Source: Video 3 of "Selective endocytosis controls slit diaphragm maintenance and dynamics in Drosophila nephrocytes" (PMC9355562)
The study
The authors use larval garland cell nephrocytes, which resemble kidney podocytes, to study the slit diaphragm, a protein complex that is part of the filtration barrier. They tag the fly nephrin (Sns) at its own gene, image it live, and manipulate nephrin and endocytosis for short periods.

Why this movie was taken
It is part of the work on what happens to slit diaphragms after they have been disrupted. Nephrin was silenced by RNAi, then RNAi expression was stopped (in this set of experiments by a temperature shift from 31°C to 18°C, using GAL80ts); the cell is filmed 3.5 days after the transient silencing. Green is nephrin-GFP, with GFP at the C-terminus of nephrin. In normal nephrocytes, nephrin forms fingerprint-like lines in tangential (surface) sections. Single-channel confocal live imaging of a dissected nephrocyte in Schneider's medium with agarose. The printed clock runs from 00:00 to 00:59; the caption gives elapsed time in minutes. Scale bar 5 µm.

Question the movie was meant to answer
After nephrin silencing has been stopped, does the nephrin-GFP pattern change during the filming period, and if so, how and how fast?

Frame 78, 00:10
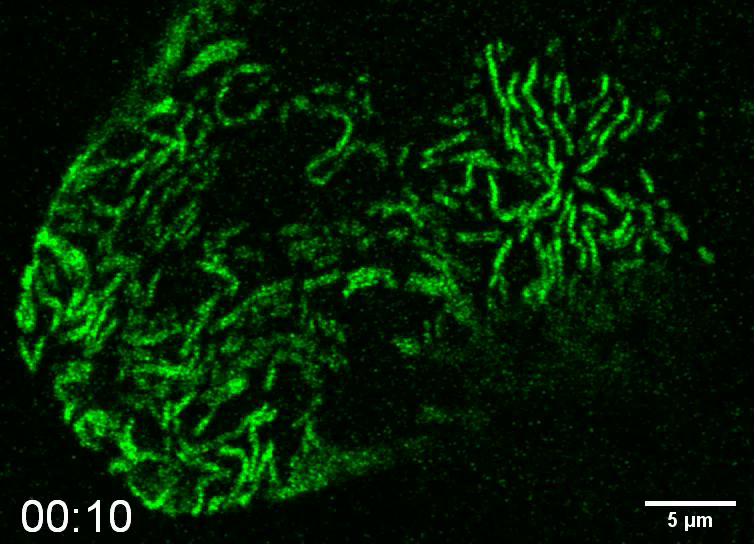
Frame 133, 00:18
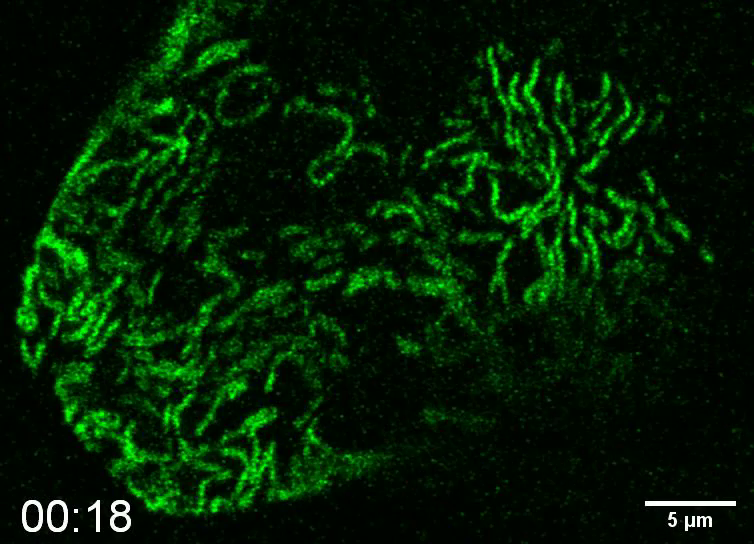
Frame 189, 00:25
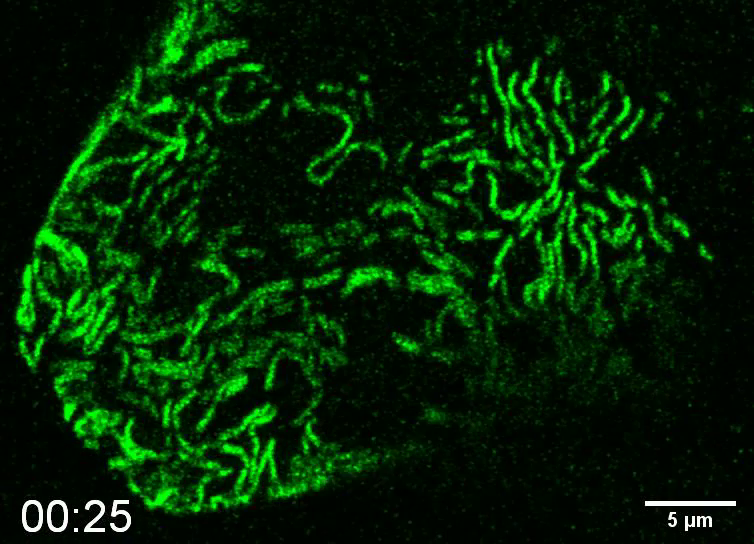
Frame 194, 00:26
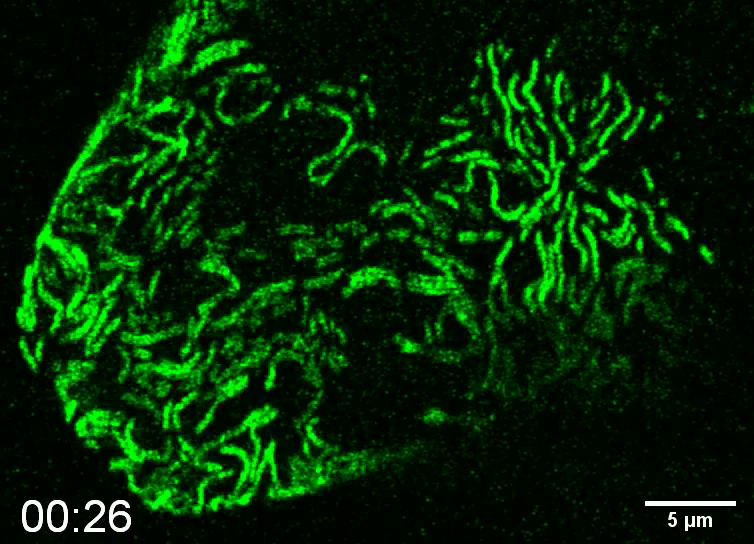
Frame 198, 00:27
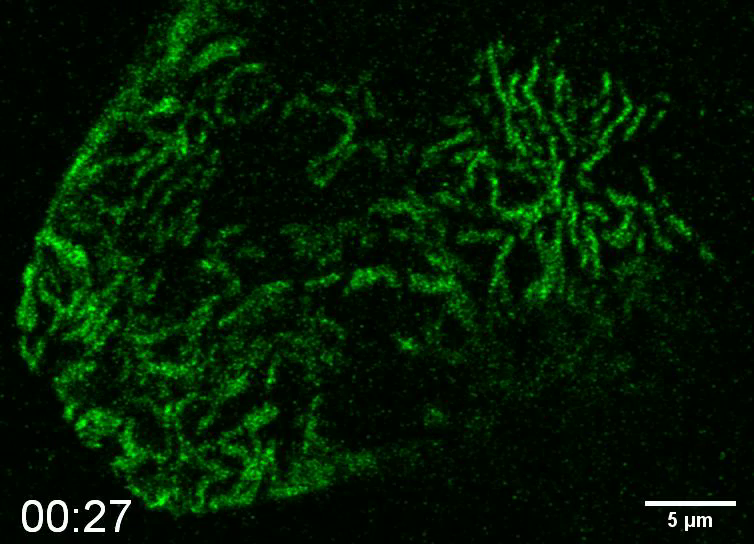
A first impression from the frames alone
Two nephrin lines join end to end as a nearby spot at a rod end disappears. According to the frame-by-frame notes, a small nephrin spot beside a gap fades between about 00:10 and 00:14 while signal in the gap rises, and the joined line lasts to 00:59. Nearby lines keep their shape. This looks like a partner switch between line ends, with one rod losing its end as two others connect. If real, already assembled nephrin could be re-used for local line elongation without a new supply (inference). It is a single event less than a micrometre across, so a local tilt is possible.

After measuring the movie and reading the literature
A nephrin spot moves sideways, joining two lines
In one event in one fly kidney-like cell rebuilding its filter, a small nephrin spot shifted about half a micrometre sideways within roughly five minutes as the gap between two other lines filled, and those lines then stayed joined for the remaining 45 minutes.

What cannot be shown comes first. This is one event in one cell, seen in a single optical plane. The signal balance that would prove transfer failed: the gap window regains 42% of what the spot loses. Photoconversion, z-stacks and a second recovering cell are needed and are not available.

What is seen is clear. Nephrin lines were filmed in a nephrocyte rebuilding its slit diaphragms, with 103 distinct images about 35 s apart. Until 8 min a bright spot sits above a short vertical rod, half a micrometre to the side of a dark gap between two other rods. The peak then shifts stepwise towards the gap, from 643 px to 653 px by 13.9 min. Spot loss and gap filling reach half-way one image apart, at 10.4 and 11.0 min. At 9.8 min the spot looks continuous with the vertical rod, as if its tip were leaning over. The two other rods then read as one line until 59 min.

The first reader described one place fading as another filled. A mixture of fixed 'before' and 'after' pictures fits the transition poorly (R2 0.47 and 0.74, against 0.82-0.99 elsewhere), so signal really occupied places in between. That favours movement, but the spot dims on the way, is lost in some images, and the lower rod's end is bright during the change. Nephrin-GFP exchanges with a half-time near 7 min, so part of the bridge may be new protein. Re-use of assembled nephrin is therefore partly supported, and the driving force is unknown.

Focus and drift are poor explanations: the left and upper rods move no more than 0.4 px, and the spot does not follow sharpness within either interval.

A position-blind screen found this event alone in Video 3 and no join in Videos 1 or 4 (0 of 2). It recovered 60 of 60 artificial moves, but only in dark sites, which are 9% of the dense control. The control does show a line end retracting and re-spreading, so end mobility is not special to recovery. Whether joining is special to recovery cannot be told.

The paper says that lines elongate and that this movie shows 'minor changes'; Figure 1-figure supplement 1J prints three frames without comment. Bending and possible annealing of claudin strands is the nearest relative. What is new is one instance of two slit-diaphragm lines becoming one as a neighbouring nephrin spot moves in.

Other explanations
1) Spot removed by endocytosis while the ends grow with newly delivered nephrin (~0.25). For: FRAP half-recovery ~7 min, mobile fraction ~65% (measured at cell edges, not in recovering cells); the signal balance fails; the lower rod's end is bright at x=655 at 9.3-10.4 min, so end growth may contribute. Against: intermediate positions and the poor two-component fit. A mixture of patch movement and new supply is not excluded.
2) Tilt or focus change revealing a bridge already below the plane (~0.1). For: single plane, autofocus; other lines come into view lower in the field; gap signal after joining correlates with sharpness (r=0.40). Against: spot does not track sharpness within either interval (r=0.09, -0.20); the change is not reversed through later focus swings; left and upper rods stay put.
3) Drift, bleaching, saturation, repeated frames (~0.03). Against: registered, distinct images only, controls near stable (left control falls ~4%, right rises ~4%); only occasional saturated spot pixels.
4) Shear of the local membrane carrying all rods (~0.02). Against: left and upper rods do not follow; right rods move 1-2 px only.

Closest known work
Nearest in the same tissue: PMC9355562 (source, opened in passages): same cell, line elongation during recovery, nephrin turnover. Left as new: one observed instance of how two lines can become one.
Nearest in kind: PMC6123731 (opened in passages): live claudin-2 strands bend and move laterally over minutes; its introduction mentions branching and 'possibly annealing'. Different junction, cultured cells; no slit diaphragm.
PMC12489029 (opened in passages): sns silencing shortens lines; cryo-ET shows line ends with intact fishnet; static.
PMC10546876 (opened in passages): embryonic assembly of first slit diaphragms; no end joining found.
PMC8710305 (opened in passages): CUBAM and slit-diaphragm positioning; no live joining found.
PMC11335299, PMC2500017 (search openings only): cortical nephrin foci without NEPH1; restricted mobility at septate junctions.

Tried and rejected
- Signal balance to prove transfer: failed, 42% regained.
- Two fixed components fading and rising: poor fit in transition, good outside it. Adding a third mobile spot improves the fit, but it also improves fits of images outside the transition, so that step alone was not used as evidence.
- Drift and focus: see rivals.
- Search for repeats: overlays and automated screen in Videos 1, 3, 4 found no second join. Sensitivity check: artificial spot-to-gap moves were recovered 20 of 20 in each movie. These were idealised (gap gain 55% of spot height) and placed in dark sites, only 9% of pixels in control Video 1 versus 70% in Video 3 and 30% in Video 4. Absence in the dense control is therefore weak evidence and no rate is claimed.
- Video 1 event: end retraction and re-spreading, not a partner switch.

